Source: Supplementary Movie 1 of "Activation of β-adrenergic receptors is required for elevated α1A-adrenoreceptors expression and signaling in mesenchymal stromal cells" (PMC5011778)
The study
The authors culture human mesenchymal stem/stromal cells (MSCs) from subcutaneous fat of healthy donors and examine which adrenergic receptors they carry and how their responsiveness to noradrenaline is regulated.

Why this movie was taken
It belongs to the first part, which tests whether the adrenergic receptors on cultured MSCs are functionally active. Cells were seeded sparsely to prevent cell-to-cell communication and loaded with Fluo-8, a dye that gets brighter when calcium in the cytosol rises (shown in grey). Single panel, 10x objective; the methods describe recording 36 or 42 adjoining fields together as one large image. The label NA marks the intervals when 1 µM noradrenaline was present; by the methods, serial additions last 3 min, followed by several 5 min washes. The printed clock runs from 0 to 47 min over 96 frames, so about 30 s per frame (calculated, not stated). No scale bar is visible in the frames seen.

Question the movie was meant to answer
Does calcium in individual MSCs change when noradrenaline is added repeatedly, and if so in which cells and at which additions?

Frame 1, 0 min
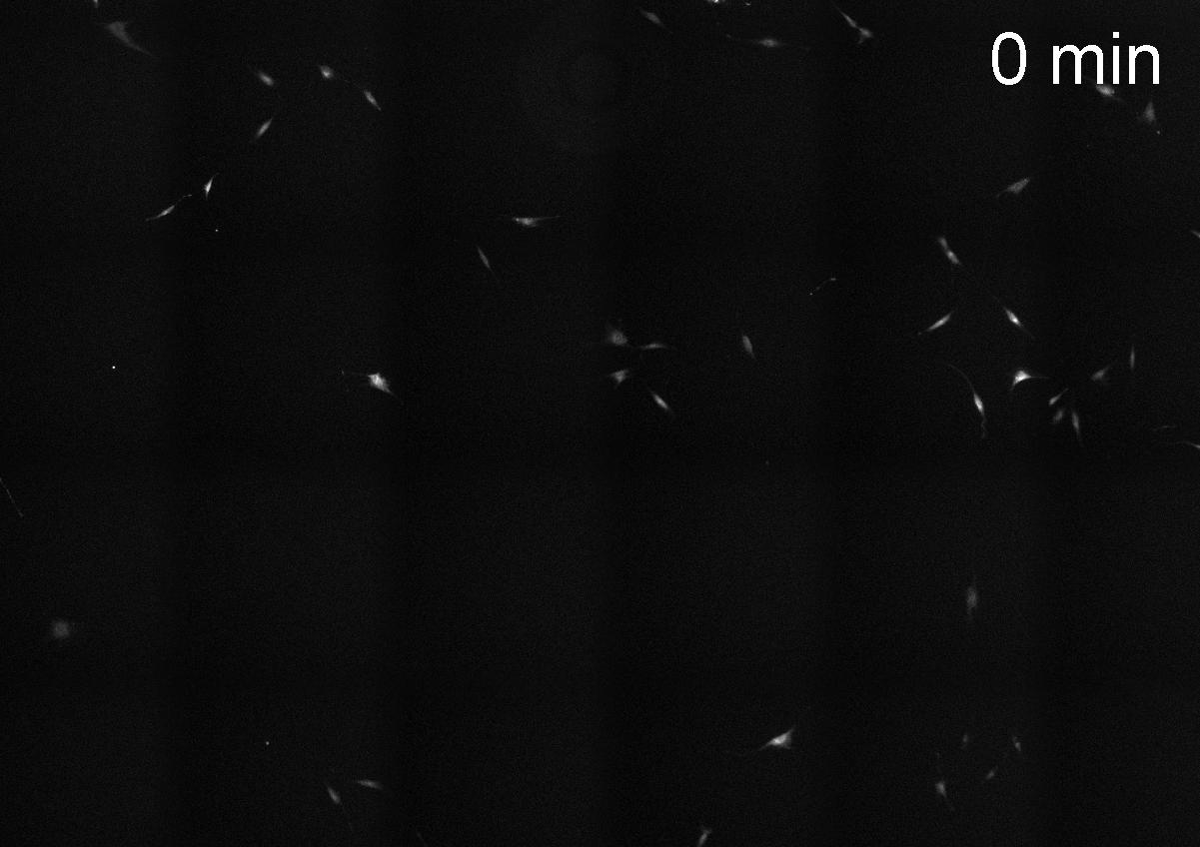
These are human stromal cells from fat, spread thinly on the dish as separate spindles and small triangles with long, thin processes. In fat, sympathetic nerves release noradrenaline, and cells sense it through adrenergic receptors. From other work, α1 receptors couple through Gq to phospholipase C, whose product IP3 opens calcium channels in the endoplasmic reticulum; pumps then return the calcium to the store or push it out of the cell. β receptors mainly raise cAMP, and α2 receptors classically lower it, although in primary fat-derived stromal cells an α2 agonist can also raise calcium (PMC6321284). A cell could therefore sense noradrenaline without a large calcium rise. Fluo-8 reports only the calcium branch, and repeated doses will ask which cells use it and whether they respond again.

No noradrenaline is present yet, so the cells are at baseline: their bodies glow weakly to moderately and their processes are fainter. A few are brighter than their neighbours, such as the triangular cell beside the small group on the right, but one frame cannot tell higher resting calcium from more dye or a thicker cell body. Most cells lie well apart, which limits signalling between them, although several small groups sit close enough that some exchange remains possible. Each cell's own change over time will be the useful measure.

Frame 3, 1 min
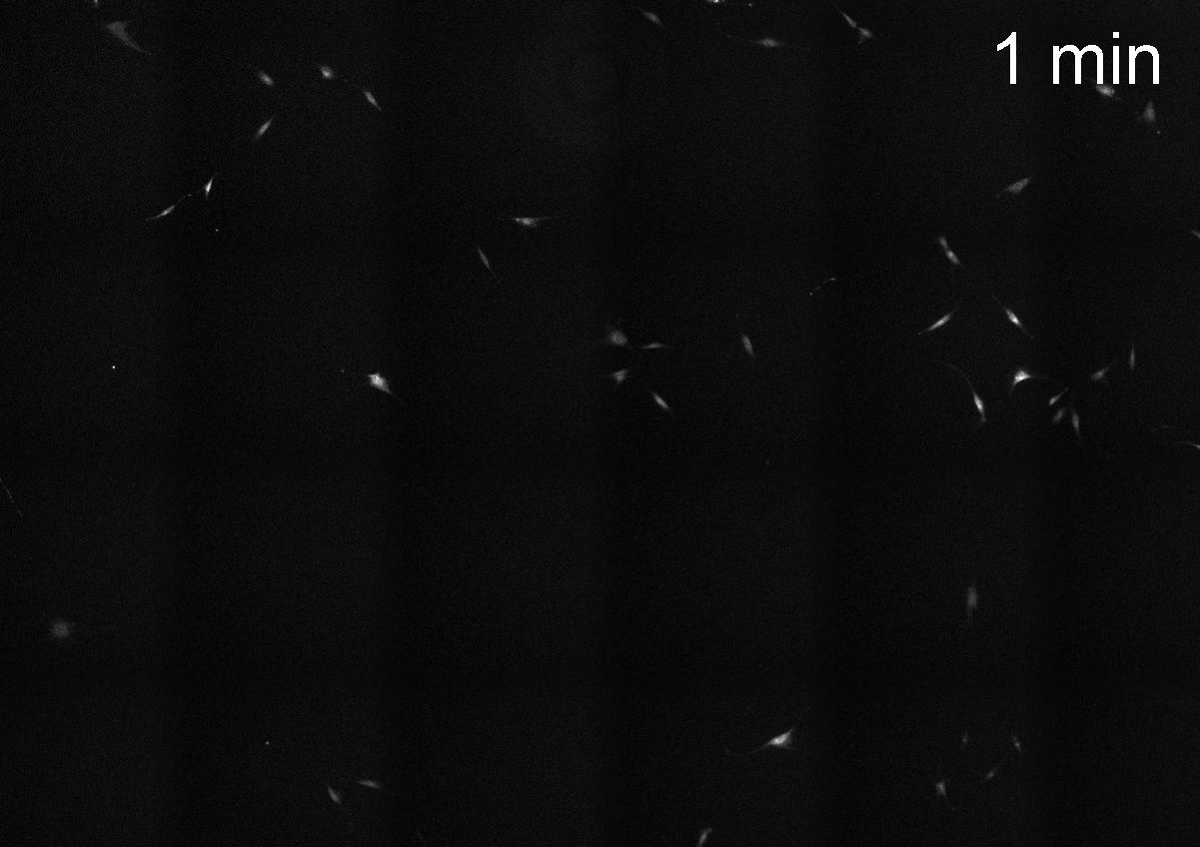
The cells hold their calcium steady before any noradrenaline arrives: no cell body brightens clearly over this minute, and the brighter cells, including the triangular one beside the right-hand group, keep their rank among their neighbours. At rest, leak of calcium into the cytosol is probably balanced by pumps returning it to the endoplasmic reticulum or pushing it out. The differences between cells therefore look like lasting ones in dye load, thickness or resting calcium, rather than transients caught in the first frame. One minute sampled every 30 s or so could still miss short or infrequent spontaneous spikes, which matters when judging later responses.

The spindle cell with the long curved process, next to that triangular cell, changes shape slightly. Its thin trailing tail bends aside and then looks shorter, while its body stays equally bright. The tail may be retracting, or may be loosely attached and swaying out of focus; nothing links it to a calcium signal.

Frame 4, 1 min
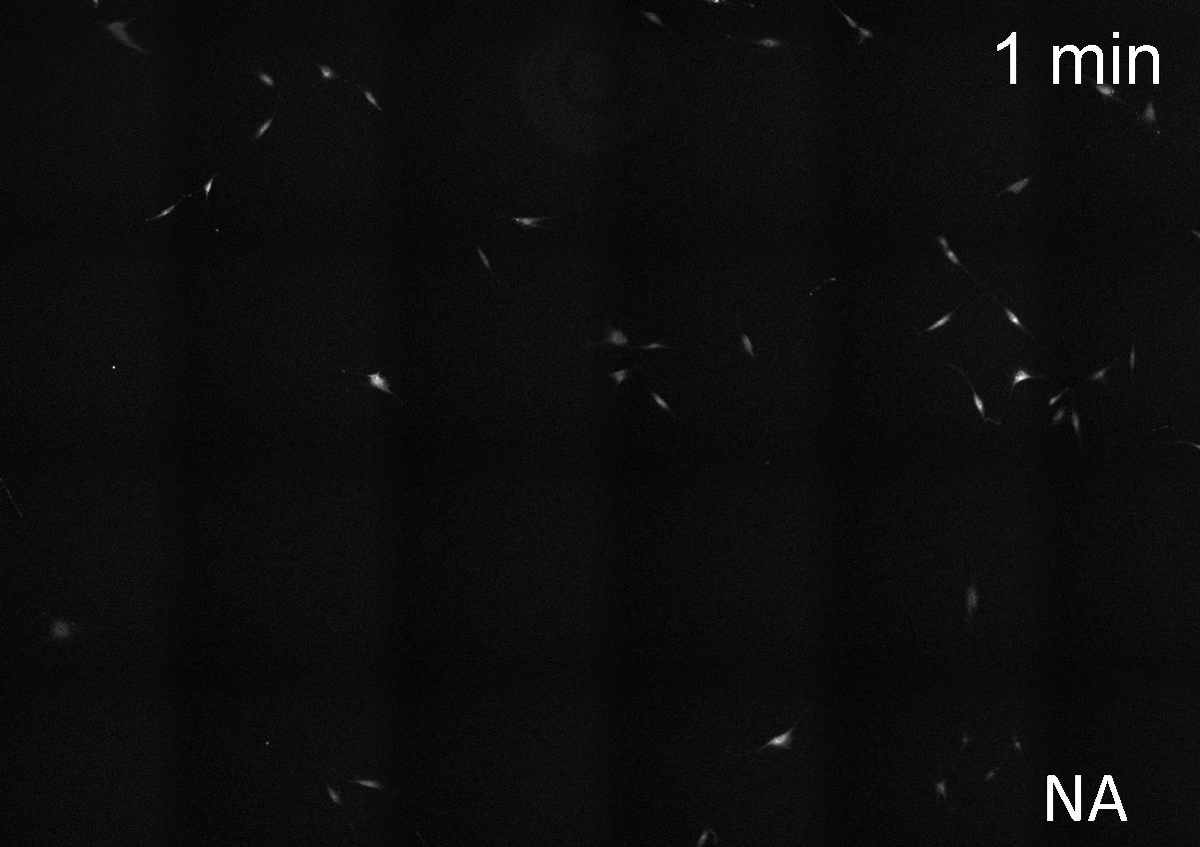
Noradrenaline has just been added, and the first cell is beginning to answer: the right-hand of the two lower-left spindles brightens by about 40% in this half minute, while its partner beside it does not change. A rise in one body with its neighbour steady is more likely the start of calcium release than a focus shift. In other cells, Gq-driven release from the endoplasmic reticulum often starts within seconds of receptor binding, so an onset this early is plausible. The triangular cell, its spindle neighbour, the flat cell at the far left and the other scattered cells stay close to baseline. The drug must still mix through the dish, so late and absent responses cannot yet be told apart.

The spindle cell's thin tail is visible again, bent sideways, so the earlier shortening was more likely swaying out of focus than retraction. The process between two spindle cells above the right-hand group also lies straighter now. Fluid movement during the addition probably shifts such loosely held processes, since no calcium change accompanies it in those cells.

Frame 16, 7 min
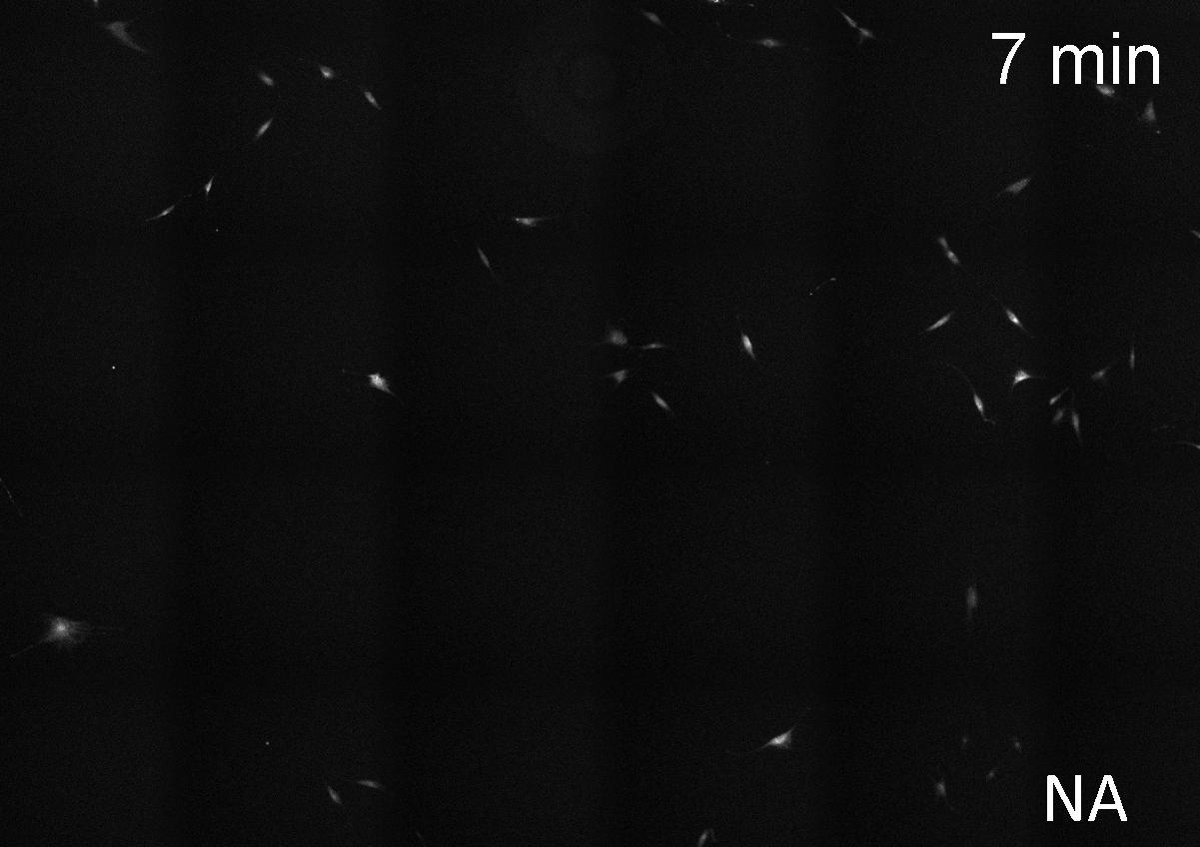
A few cells now answer noradrenaline with calcium, while most do not. By 2 min the lone spindle cell between the central and right-hand groups brightens about fivefold, and the broad, flat cell at the far left and the right-hand of the two lower-left spindles also flare. The triangular cell and its neighbours show no comparable rise, so the drug divides the population rather than raising calcium everywhere.

The responders recover differently. The lone spindle dims over several minutes and levels off by about 6 to 7 min at more than twice its resting signal, the lower spindle settles by about 5 min, and the flat cell is back down by 3 min but flares again at 7 min. The onset fits Gq–IP3 release from the endoplasmic reticulum, probably through α1 receptors, though no blocker tests it here and α2 receptors may contribute in these cells; the maintained level probably reflects continued release or calcium entry. The second flare, with the NA label still on, may be an oscillation, a new addition or spontaneous activity. Silent cells may lack enough receptor, or signal through cAMP, which Fluo-8 cannot report.

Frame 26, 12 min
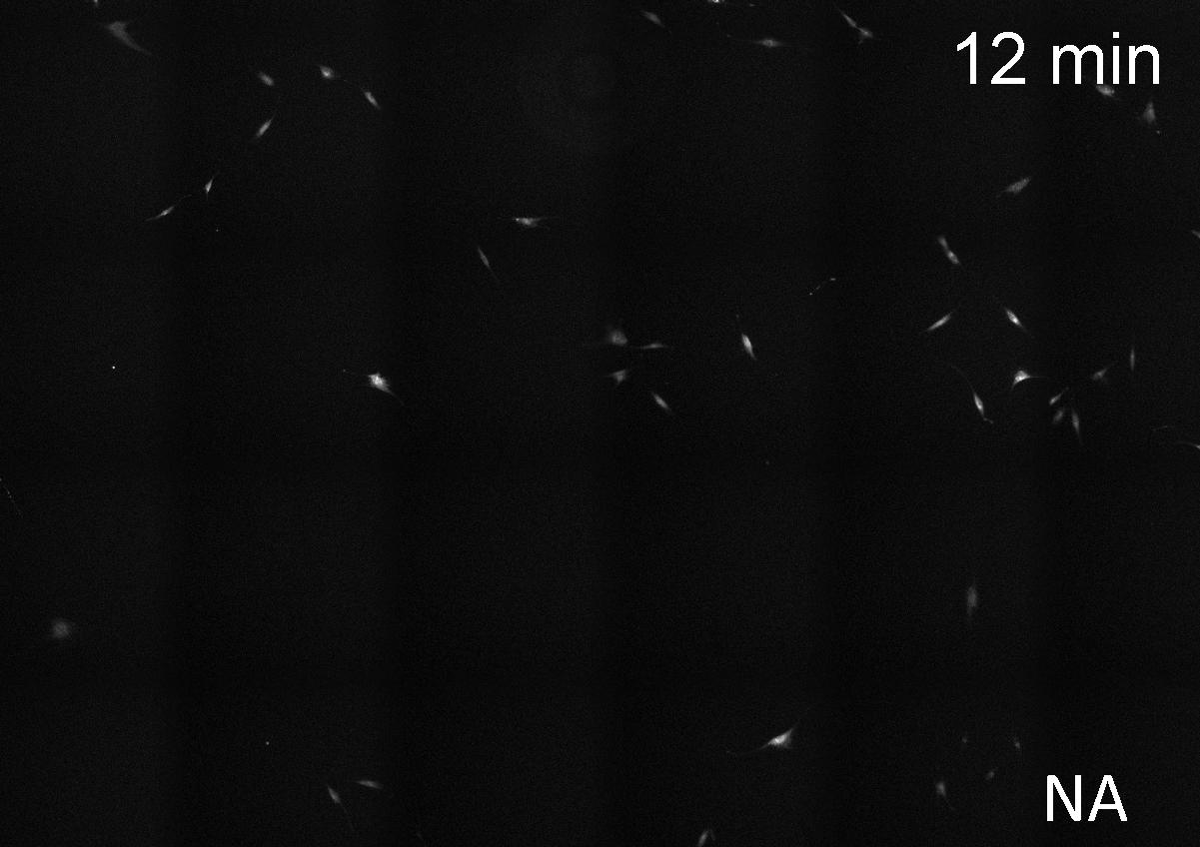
The flat cell at the far left ends its second calcium flare quickly: its body falls back to a dim glow within about a minute, by 8 min, and no further flare is visible up to 12 min. Its thin, spread edges, lit during the flare, fade with it, so the calcium rise had probably reached most of the cell and the edges are now simply too thin and dim to see, rather than retracted. Such fast clearance fits pumps returning calcium to the store or expelling it. Two flares then quiet under a continuous NA label argue against regular, sustained oscillation, though they do not separate receptor desensitization, store depletion or a spontaneous second event.

The lone spindle does the opposite and holds its calcium up: it stays near 70, against about 31 before the drug (body signal above background), for the whole interval. This is a true plateau, less than a third of the first rise above rest, in which calcium release or entry balances the pumps. The triangular cell only dims slowly, probably by bleaching or dye loss, and its neighbours show at most slight drifts, which makes a merely delayed response less likely. The NA label has now lasted far beyond 3 min, so it may not mark single additions.

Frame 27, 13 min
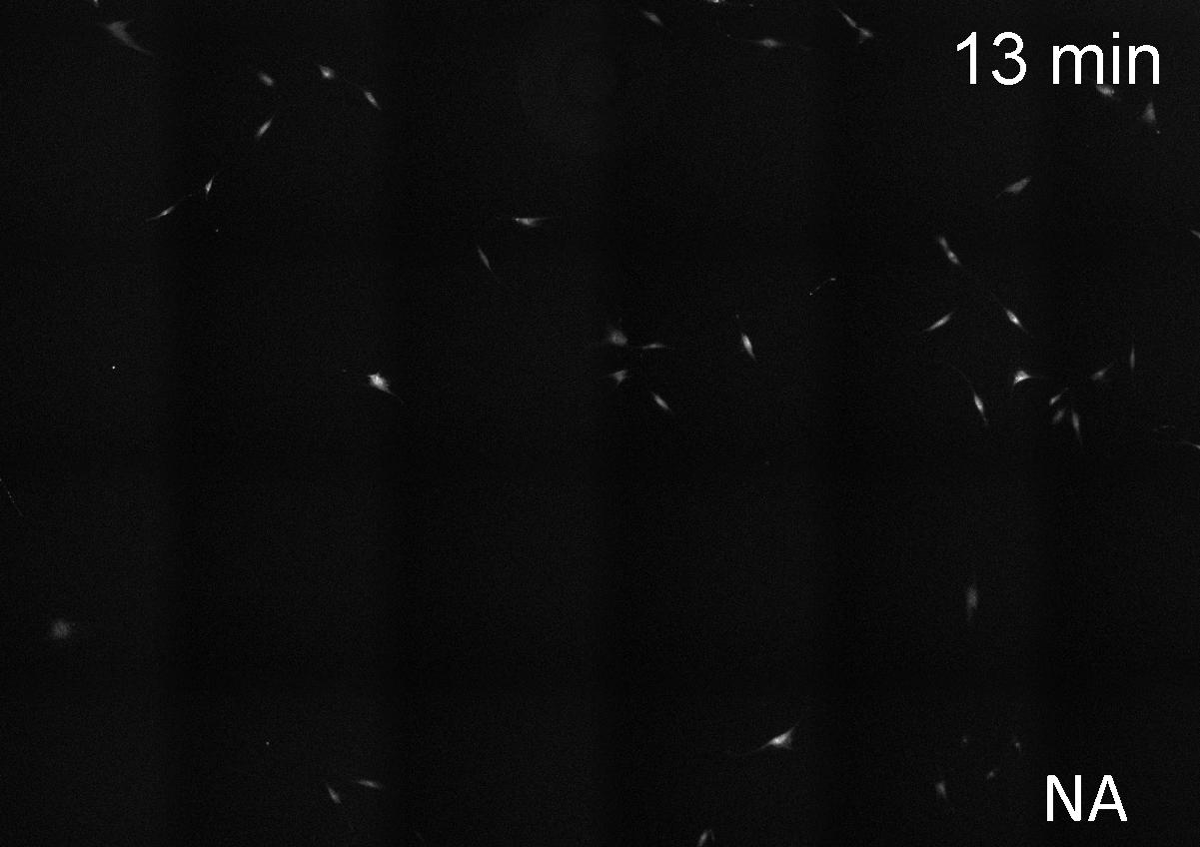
The responders keep the calcium levels they had reached, and no cell body brightens over this half minute. The flat cell at the far left and the lower-left spindle are at rest, whereas the lone spindle still carries more than twice its resting signal. In the first two, quiet under a continuing NA label fits receptor desensitization, partly emptied stores or simply a response that has ended. In the lone spindle, signalling is evidently still running, because pumps would otherwise have brought it down. The triangular cell and its neighbours remain silent.

Only loosely held processes move. The spindle beside the triangular cell, whose tail was hooked sideways, now holds it nearly straight, and the spindle above shows a faint process stretching toward the next cell. Because these processes shifted in a similar way around the first addition, the fluid may have been disturbed again, possibly by another addition or solution change, but swaying alone cannot show that.

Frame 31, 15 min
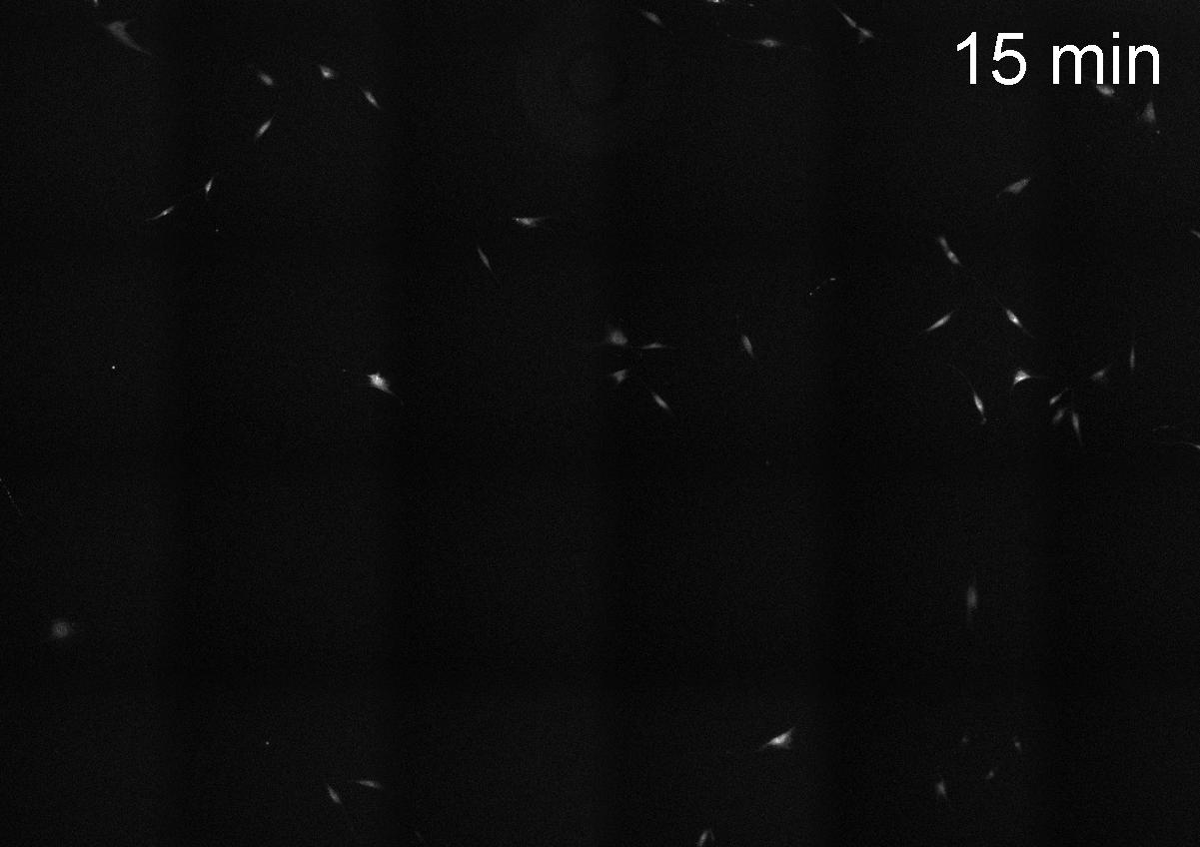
The lone spindle between the central and right-hand groups loses its remaining calcium signal as noradrenaline is withdrawn. Its body falls by about half in the first frame after the NA label disappears, is back at its original resting level within another half minute, and stays there to 15 min. Most of its neighbours keep their brightness, so a focus shift or dye loss across the dish is unlikely.

The plateau probably needed continuing receptor occupancy: without agonist, Gq and phospholipase C would switch off, IP3 would fall, and pumps would outpace calcium release and entry. A plateau held for about 6 min under the drug and lost within a minute of its removal also shows that this cell's receptors had not fully desensitized. A spontaneous fall coinciding with the wash cannot be excluded from one cell.

The flat cell at the far left was already quiet and stays so, as do the triangular cell and its group. Washing itself triggers no visible calcium rise, which makes fluid movement a less likely cause of the earlier responses.

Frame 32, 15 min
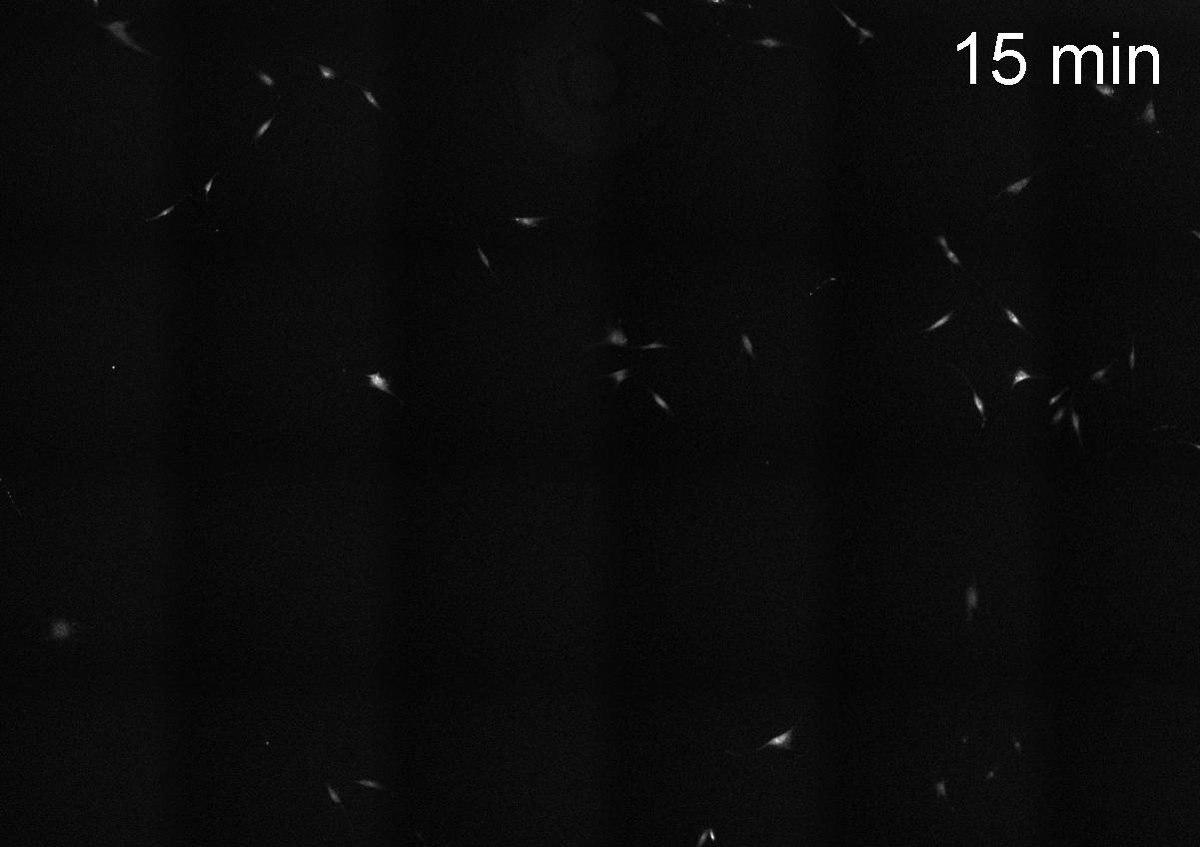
The cells stay at rest in noradrenaline-free medium, except for one local event. The cell cut off by the lower edge of the field lights up a thin process that lies folded back beside its body: the process was barely visible half a minute ago and is now far brighter than the body, which keeps its own brightness. A shift of the whole cell would have changed the body too, so a calcium rise confined to the process is likely. The process is also shorter and thicker, so gathering of dye into a contracting process may add to the signal. No drug is present, so this looks spontaneous or mechanical rather than a receptor response.

The lone spindle keeps the dim level it reached after withdrawal, the flat cell at the far left remains quiet, and the triangular cell and its group hold their usual brightness. The absence of a rebound in the lone spindle fits the idea that its plateau depended on agonist, although half a minute is a short test. With Gq drive probably gone, pumps would now be refilling the endoplasmic reticulum, a step Fluo-8 in the cytosol cannot show.

